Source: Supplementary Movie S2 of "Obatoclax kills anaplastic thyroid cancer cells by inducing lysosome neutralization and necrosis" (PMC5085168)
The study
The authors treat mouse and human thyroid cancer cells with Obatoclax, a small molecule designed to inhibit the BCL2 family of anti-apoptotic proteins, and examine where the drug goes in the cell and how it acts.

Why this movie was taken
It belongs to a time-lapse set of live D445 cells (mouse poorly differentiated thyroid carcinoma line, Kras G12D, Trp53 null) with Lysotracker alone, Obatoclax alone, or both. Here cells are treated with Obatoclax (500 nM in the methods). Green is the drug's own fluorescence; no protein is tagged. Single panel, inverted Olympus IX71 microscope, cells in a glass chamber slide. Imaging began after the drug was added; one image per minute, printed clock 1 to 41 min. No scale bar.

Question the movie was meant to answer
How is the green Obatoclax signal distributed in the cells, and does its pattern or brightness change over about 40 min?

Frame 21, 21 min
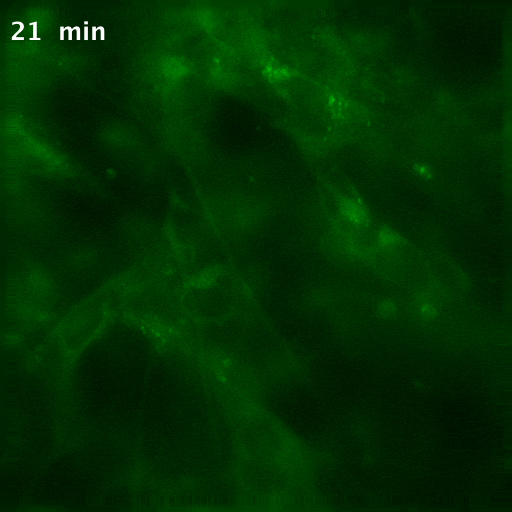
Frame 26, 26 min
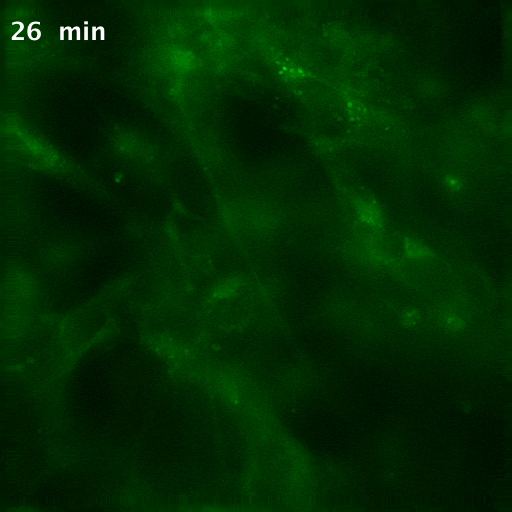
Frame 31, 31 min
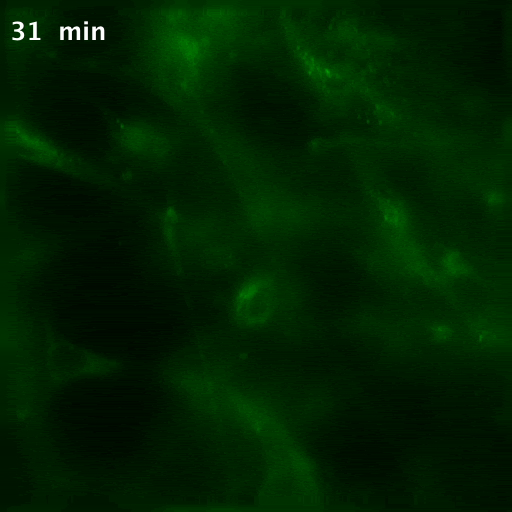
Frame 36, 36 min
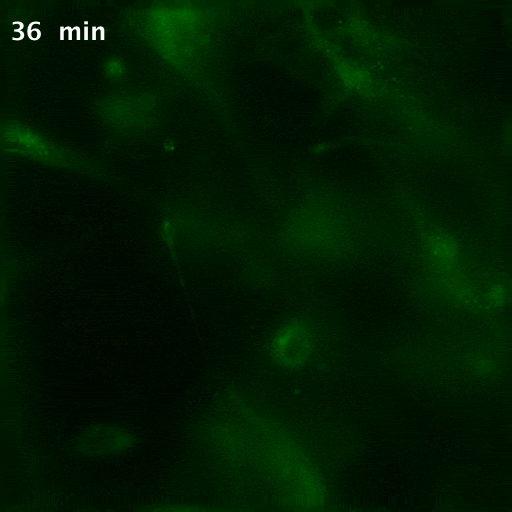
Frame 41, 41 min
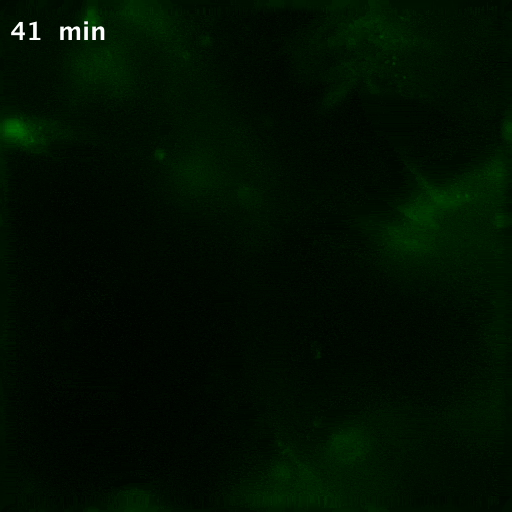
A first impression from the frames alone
A second anchored, club-tipped process forms and then recoils about a minute after the first. The notes describe one recoil, but the crescent cell's side seems to produce another. A broad spur at its border is visible by about 21 min. Its tip then barely advances while the cell body moves outward, so the spur is drawn into a thin process with a bright knob by 30 to 37 min. Between 37 and 38 min the knob jumps toward the retreating cell, several times further than it drifted in any earlier minute. The first process released between 36 and 37 min. Two tips on different cells that hold for many minutes and then let go within about two minutes suggest a shared trigger: a load passing a common adhesion limit, one release passing load to the next anchor, or a field-wide loss of adhesion. The anchoring and jump are seen; the adhesion mechanism is inferred. Coincidence is possible with only two events.

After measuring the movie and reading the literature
Two cell tethers snap as the sheet contracts
In one field of drug-treated thyroid cancer cells, two stretched, knob-tipped tethers on different cells let go about a minute apart while the whole layer was pulling away, so the close timing needs no special shared signal.

The first reader saw something real, in one field: 2 of 2 tracked tips held and then jumped. What triggers the release is untested, because nothing here reports force, adhesion or actin.

In this field of D445 cells given Obatoclax, a cell at upper right leaves a knob-tipped process on its lower side. The spur is clear from about 25-27 min, not 21. After 31 min the knob creeps by 1-3 px per frame, and between 30 and 37 min the cell body shifts about 43 px, so the process is stretched. Between 37 and 38 min the knob moves 63 px. Its old position is then empty and a knob of the same size lies in focus on the process, so focus loss or a different object is unlikely. But the body also lurches by about 30 px in that minute, and the knob goes on moving 73, 34 and 26 px. Shortening and carriage by the cell are mixed.

The first process is the cleaner snap. Its tip crept about 10 px in 15 min, then jumped 81 px from 36 to 37 min while its body moved about 13 px.

Do two releases a minute apart mean a shared trigger? Not a sharp one. The layer is already contracting: median motion climbs from 0.4 px per frame to 2.6 at 21 min and about 10-14 from 34 min, unevenly. Both tracked neighbours speed up before either release. Two independent releases in the last seven intervals would be the same or adjacent 39% of the time, or 15% over the last twenty; I chose these windows afterwards. Load passing between anchors is unlikely, because the second cell moved only 6 px during the first release. Against simple rising load, that cell's steps before its release were 12, 3 and 6 px. Field-wide retraction is supported; whether adhesion weakens or pulling rises cannot be told.

Lysotracker-only cells hardly move (1 field). The other drug-treated field retracts mildly, then slows after 31 min, with no snap seen. Light exposure also differs between conditions, so neither drug nor light is shown to be the cause.

In the passages and figures I opened (1, 3-6), the paper uses these movies for Lysotracker loss and does not mention retraction. Figures 2 and 7 and the supplementary images stayed unopened. Retraction fibres with slipping adhesions are known in detaching cells (PMC10165398), as are sudden recoil after adhesion failure (PMC6414652) and reduced adhesion with Obatoclax (PMC9862601). This is a real but ordinary example. Early contraction is the better lead, and needs replicate fields, vehicle in the same light and unexposed drug-treated cells.

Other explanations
1. Load passed from the first released anchor to the second (about 7%). For: order, 1 min lag, and after the first release the ring-cell step rises from 16 to 38 px. Against: the tips at 36 min are about 180 px apart on different cells with no visible link; the second cell moved only 6 px during the first release; the field accelerated earlier. The needed test, seconds-per-frame imaging with traction, cannot be run.
2. Sudden common loss of adhesion at 36-38 min (about 10%). For: whole field involved; PMC9862601 reports fewer focal adhesions with Obatoclax; the second cell lurches just as its tip frees. Against: motion rises over tens of minutes and two regions stay near place. No adhesion marker to test it.
3. Light damage to cells holding a fluorescent drug contributes to the retraction (not exclusive with the others; about 25-30%). For: strongest in the green-imaged drug movie, absent in far-red-only S1. Against: S3, also imaged in green, retracts only mildly; my one search found no paper on Obatoclax photosensitisation. Untestable here.
4. Focus loss, wrong object or stage jump (about 4%). Against: checks.
5. Uneven frame interval as full cause (about 2%): tracked neighbours move only 16-38 px when the tips move 63-81 px after steps of 1-3 px.

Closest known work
Nearest: PMC10165398 (opened, passages). HeLa cells round over about 15 min after enzymatic partial loss of adhesion, leave retraction fibres whose adhesions slip, and adhesion loss promotes more loss. Same: fibres and progressive detachment. Differs: enzyme not drug; no paired club-tip snap in the passages read.
PMC6414652 (opened, passages): cells load deformable fibres, then apparent trailing-edge adhesion failure gives sudden recoil. Differs: fibre matrix, migrating single cells, matrix recoil.
PMC9862601 (opened, passages): Obatoclax lowers melanoma cell adhesion after 16 h, filopodia after 24 h, and focal adhesions at 10 uM for 3 h. Differs: that focal-adhesion dose is 20 times higher, times are hours, no recoil shown.
PMC4780728 (opened, keyword search): no relevant passage on detachment returned.
PMC4156353 (search result only, not opened): Obatoclax blocks colorectal cell migration.
What is left as new: only this instance, two snaps in one Obatoclax-treated thyroid field within 40 min.

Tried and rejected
First seed for the second knob was about 30 px too low and gave noise; redone in a check. Tip tracking before 30 min is unreliable (1.9-8 x noise, jumps of 4-8 px), so no anchoring claim is made there. Body match for 38-39 min rejected (NCC 0.68). Tip-to-body length over time, the test the first reader asked for, was only approximated by two separate tracks: the shaft fades and line profiles were too noisy beyond about 50 px. Stage shift, focal loss and a wrong-object explanation were checked and found unlikely. Light damage and load transfer could not be tested.

